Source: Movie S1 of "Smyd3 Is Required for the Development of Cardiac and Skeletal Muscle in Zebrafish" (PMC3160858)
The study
The authors examine where and when smyd3 is expressed in zebrafish, and inject fertilized eggs at the 1- to 2-cell stage with antisense morpholinos against smyd3, or with a five-base mismatch control morpholino, to ask what the gene does in embryonic development, including that of the heart and trunk.

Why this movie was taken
It is the uninjected control in a set of three heartbeat movies; the other two show an embryo given the mismatch morpholino and one given the smyd3 morpholino. It shows a single living embryo at 48 hours post-fertilization, in one panel. The image looks like transmitted light, with no fluorescent marker described. The methods say embryos were anesthetized on ice and viewed under a macro zoom microscope, but do not give settings for the movies. No clock is visible in the frames supplied and the frame interval is not stated. The scale bar reads 100 pixel, with no conversion to micrometres.

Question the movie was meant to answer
What do the heart and any heartbeat look like in an uninjected embryo at this stage?

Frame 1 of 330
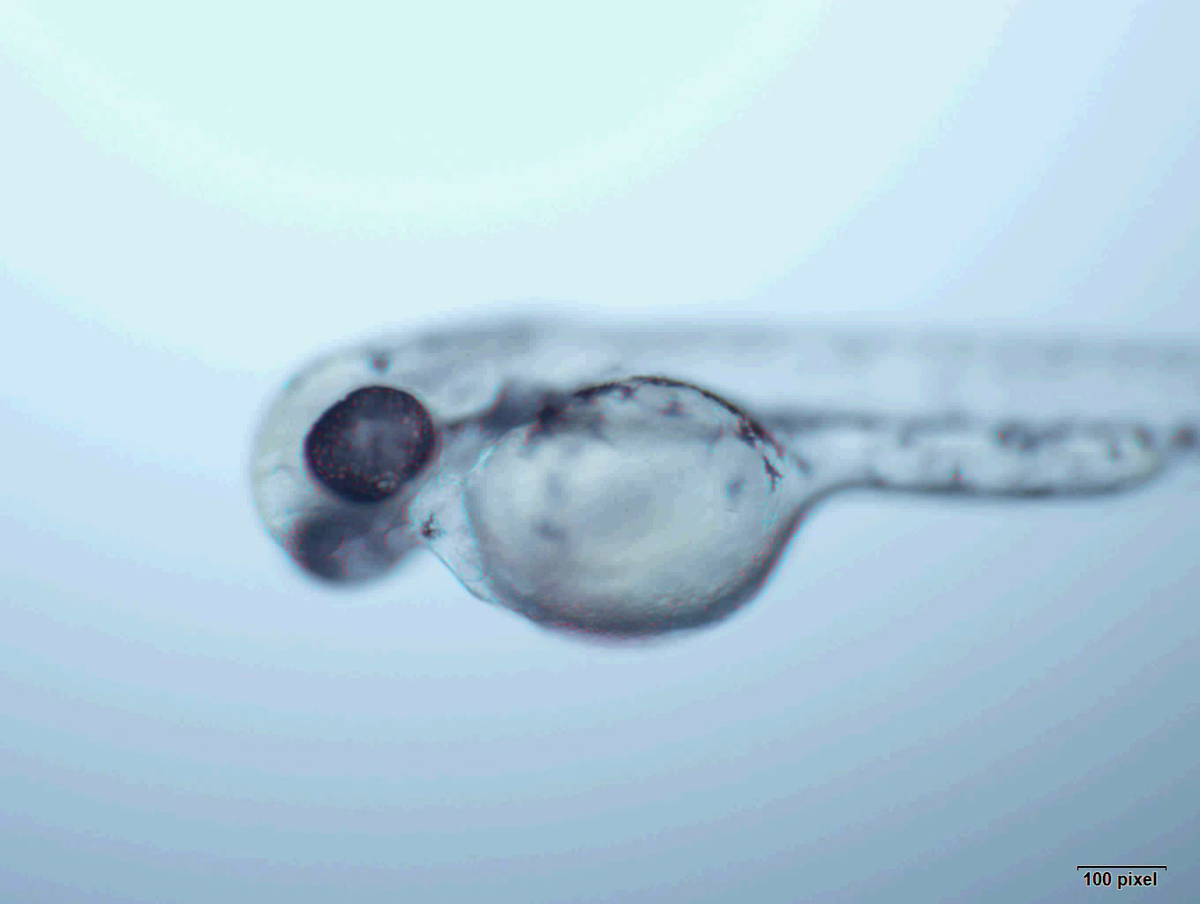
This uninjected 48-hour zebrafish embryo, seen roughly from the side, carries its heart in the wedge of clear tissue between the underside of the head and the front of the yolk. By this age, other work shows, the heart tube has looped into an atrium, which collects blood returning over the yolk, and a ventricle, which drives it toward the gill arches and aorta. Pacemaker cells at the inflow end start each beat; the calcium rise that follows makes the atrial and then the ventricular muscle contract. The movie asks how this pump looks and beats without injection, as a baseline for embryos given mismatch or smyd3 morpholino.

The body fits its stated age: the retinal epithelium is heavily pigmented, melanophores have spread over the upper yolk and along the yolk extension, and the trunk is straight. Yolk still fills a large, rounded sac, the embryo's food store. The pericardial wall runs tightly from head to yolk without ballooning, so there is no obvious oedema, the fluid build-up that often accompanies failing circulation. Faint outlines within the wedge probably belong to the heart, but the chambers cannot be separated with confidence, and one still frame cannot show whether they are beating.

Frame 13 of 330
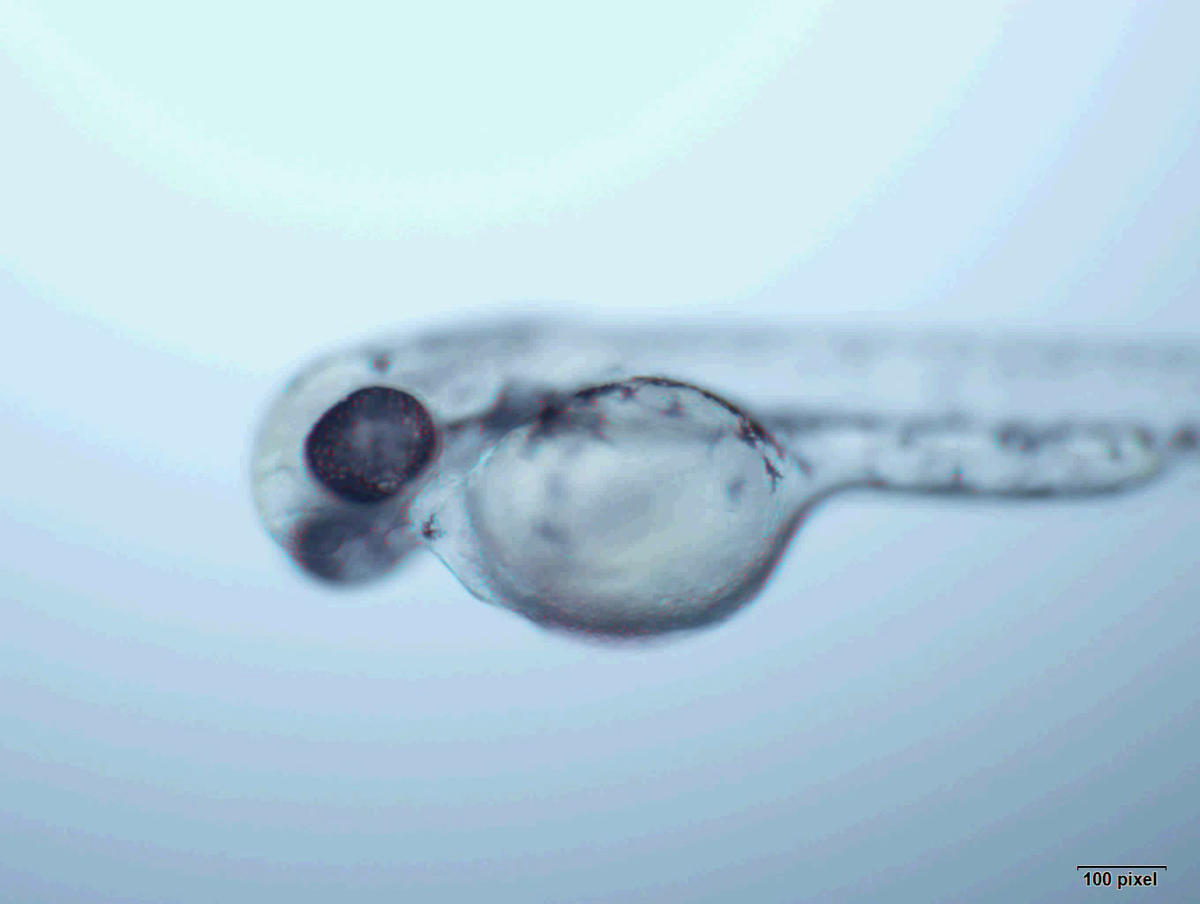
The heart beats: around frame 5 the strip of tissue lying over the front of the yolk suddenly pales, and at the same moment the tissue between it and the pericardial wall darkens. The strip has darkened again by about frame 10, while the chamber under the wall is only now losing its dark tone. The simplest reading is that the atrium, over the yolk, squeezes its blood into the ventricle, which then empties toward the gill arches while the atrium refills. I name the chambers from their position and from this alternation, so the names are probable rather than proven.

As the ventricle fills, the pericardial wall is pushed very slightly outward, and the faint curved chamber outline seen at the start is lost among dark speckles that are probably red blood cells. The rest of the embryo holds still apart from a very slight shift of the whole animal, with no swimming twitch, so this movement belongs to the heart.

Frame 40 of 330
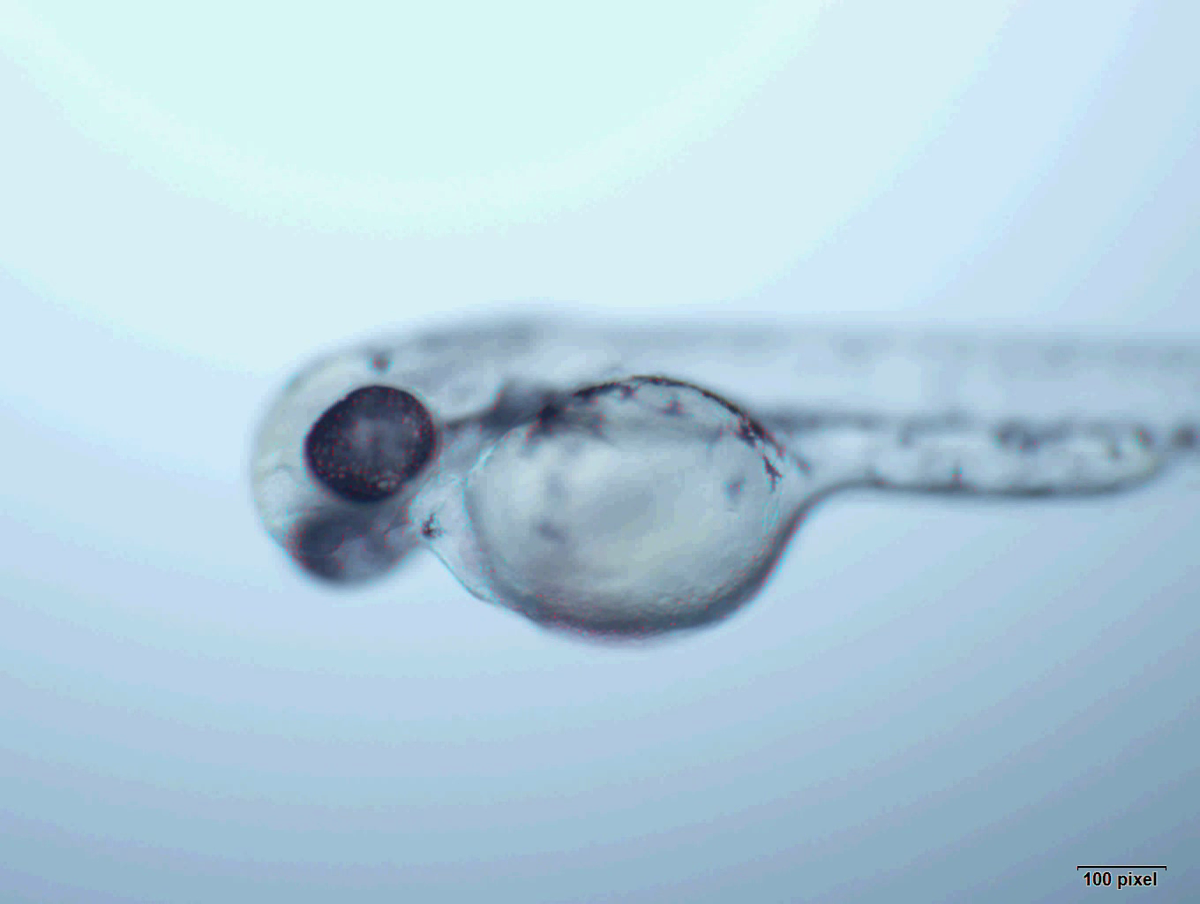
The heart completes the emptying phase of its first beat, then beats again at about frame 23, and starts another at about frame 40, some 17 frames apart. Each time the presumed atrium over the yolk pales within about a frame and darkens again over roughly four to six. The ventricle darkens with the atrial squeeze and stays dark for about eight frames before it pales, so blood leaves it while the atrium is already refilling.

Haemoglobin is the likely source of this contrast: as each chamber darkens it loses more of the short wavelengths, which red cells absorb strongly, than of the long ones. The eye and the melanophores beside the heart show no such rhythm. The pericardium stays close to the yolk, with no visible swelling, and the trunk muscle makes no visible twitch.

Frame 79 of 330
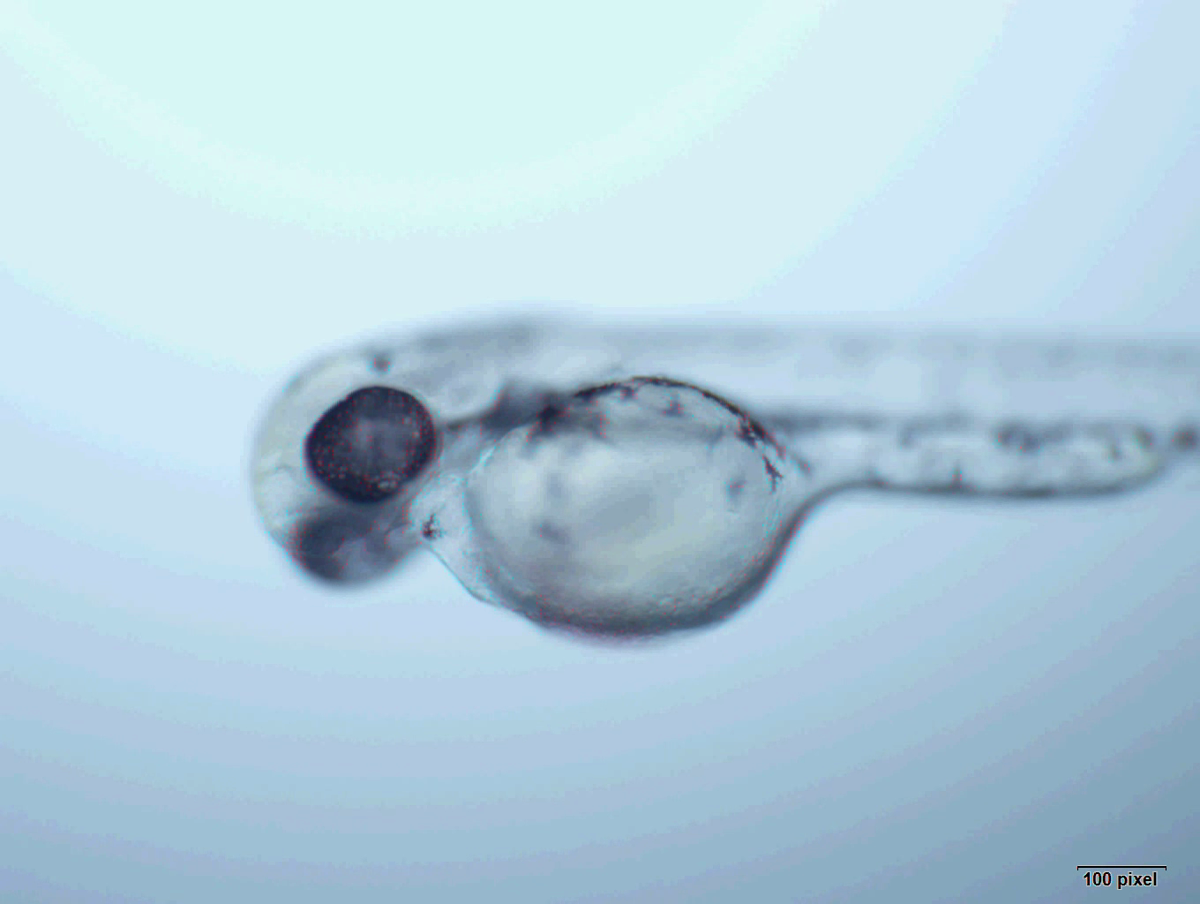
The heart keeps a steady rhythm, beating at about frames 58 and 76, about 18 frames after each previous beat. Just before each one, the ventricle is small and pale and its wall shows as a thin curve set in from the pericardial wall, while the atrium over the yolk is dark and full. As the atrium pales, the curve disappears and the wedge fills with dark speckles, as expected when blood from one chamber stretches the next.

The order fits a wave of excitation that starts at the inflow end: in other work, fewer than ten pacemaker cells in the sinus venosus start each beat at about this age [PMC5747520]. The pericardial wall still runs close from jaw to yolk, which fits a heart that is pumping, although a tight sac alone would not prove it.

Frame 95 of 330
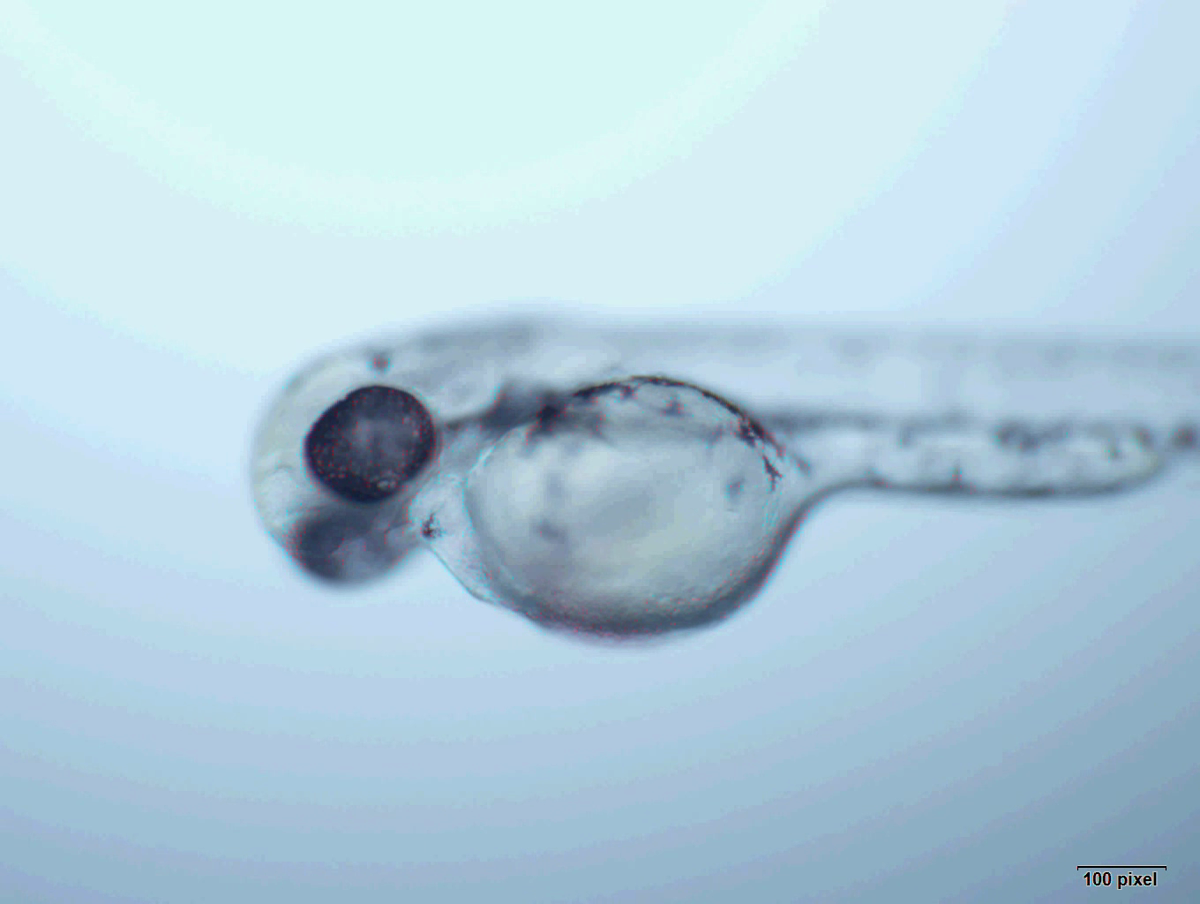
The ventricle empties and the heart then beats again: the chamber pales by about frame 83, and the next atrial squeeze follows at about frame 91 to 92, 16 frames after the previous one. Between these, at frame 90, the ventricular wall stands out as a smooth curve just inside the pericardial wall. By frame 93 it has been lost as dark blood fills the chamber.

The wall movement is small: between full and empty, the ventricular outline moves inward by only about 3% of the eye's width, and the pericardial wall follows by less than half of that. If the eye is about a quarter of a millimetre wide, as is usual at this age, the ventricular wall moves by some 5 to 8 micrometres. The sac thus barely changes as one chamber gives its blood to the other, and the pericardium remains free of obvious swelling.

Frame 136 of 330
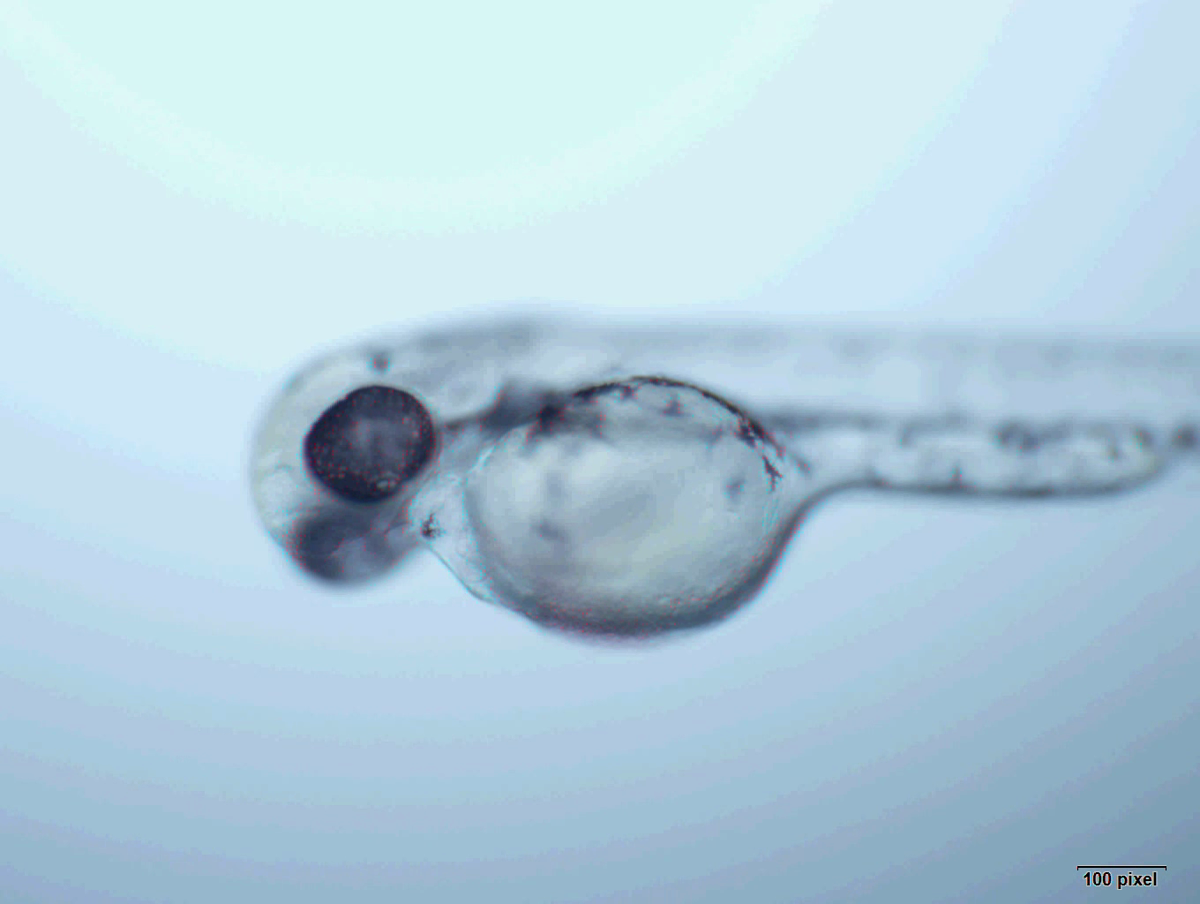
The heart beats twice more, at about frames 110 and 128, each 18 frames after the last, with the same exchange between atrium and ventricle. Blood is also returning to it: on the lower front of the yolk, leading up to the heart, a tongue of fine speckle stirs strongly during each atrial refilling and quietens between pulses. The back of the yolk, which would share any rocking of the embryo, does not do this.

The speckle is probably red cells in a common cardinal vein, the broad vessel that, in other work, carries blood over the yolk to the atrium. Single cells cannot be followed, but pooled over many beats the speckle moves toward the heart during these pulses. Flow that surges as the atrium relaxes and fills is what this pump should produce. The pericardium still shows no swelling.

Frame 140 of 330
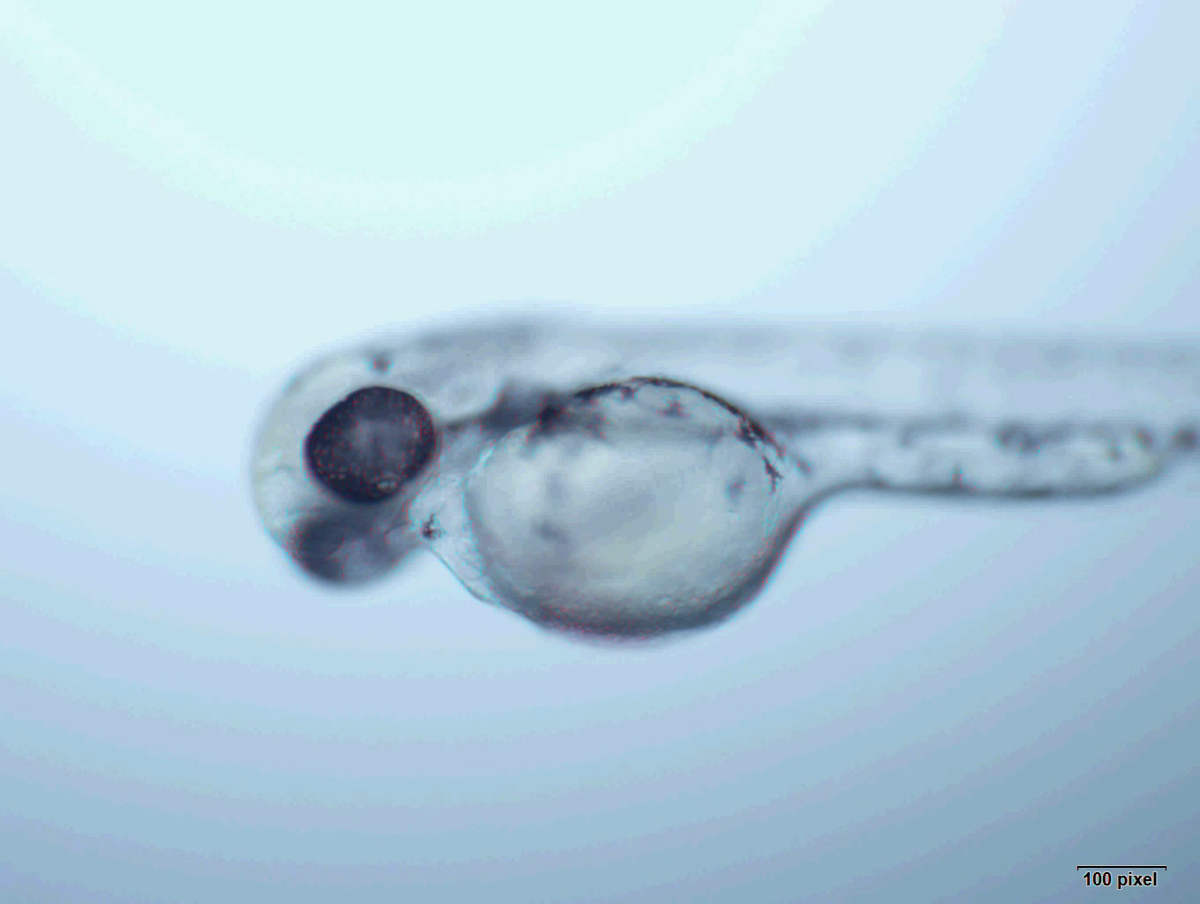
The heart is between two atrial squeezes over these four frames: the ventricle is at its smallest and palest, with its wall drawn in as a clear curve inside the pericardial wall, and the atrium over the front of the yolk is dark with returned blood. The tissue nearest the jaw melanophore shows small bright loops that change little, and the pericardial wall is at its innermost.

This quiet stretch is part of each cycle and not a pause. It falls about 10 to 12 frames after the last squeeze, when the ventricle has already emptied and the next pacemaker signal is still to come.

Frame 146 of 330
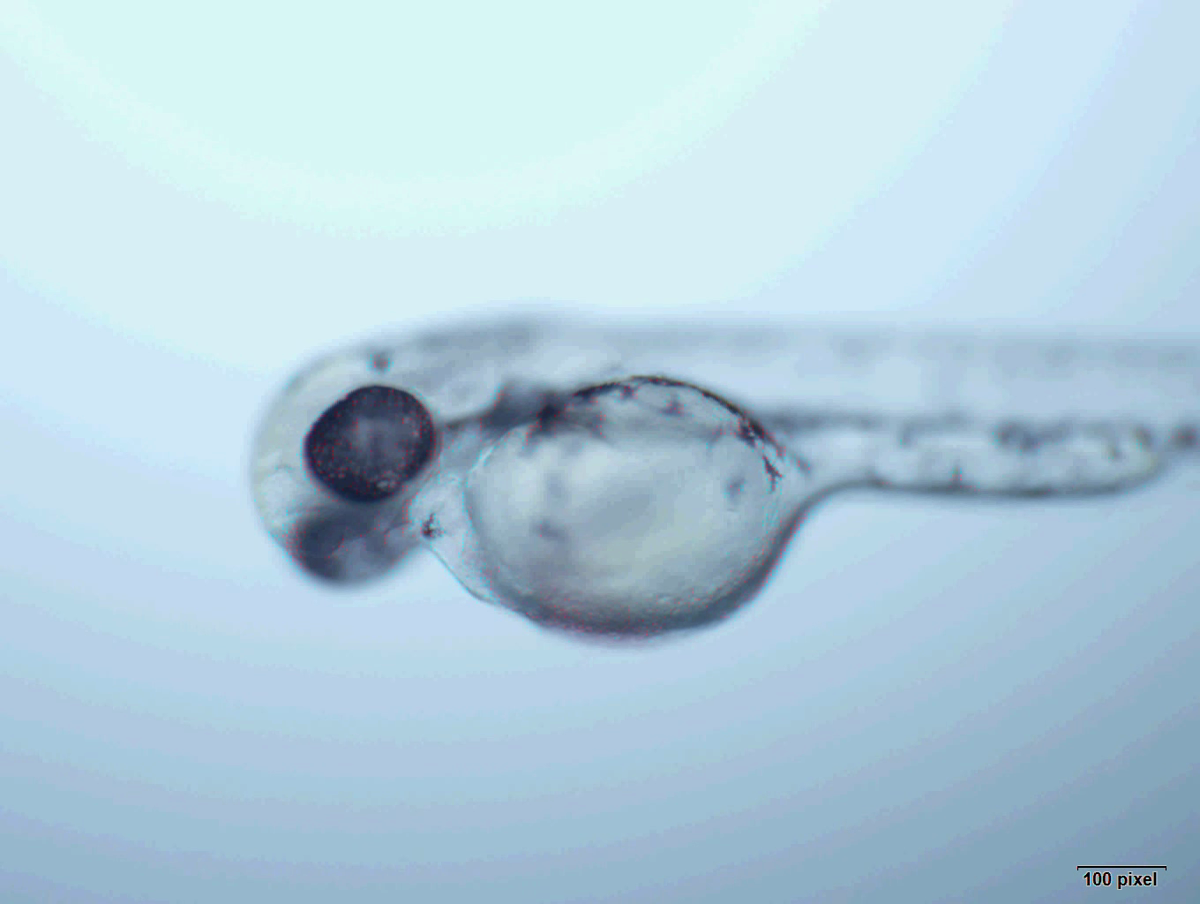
The heart starts a new beat in these six frames. At frames 141 and 142 the ventricular wall is still a clear curve in a pale wedge, but by frame 144 the curve is fading as the chamber begins to fill. At frame 145 the atrium over the yolk pales abruptly and the ventricle turns dark, so blood has crossed from one chamber to the other within a few frames.

The atrial squeeze is the fastest event in the cycle. That fits other work at about this age, in which calcium rises more quickly in atrial than in ventricular muscle [PMC5747520]. The jaw melanophore beside the heart keeps its place throughout.

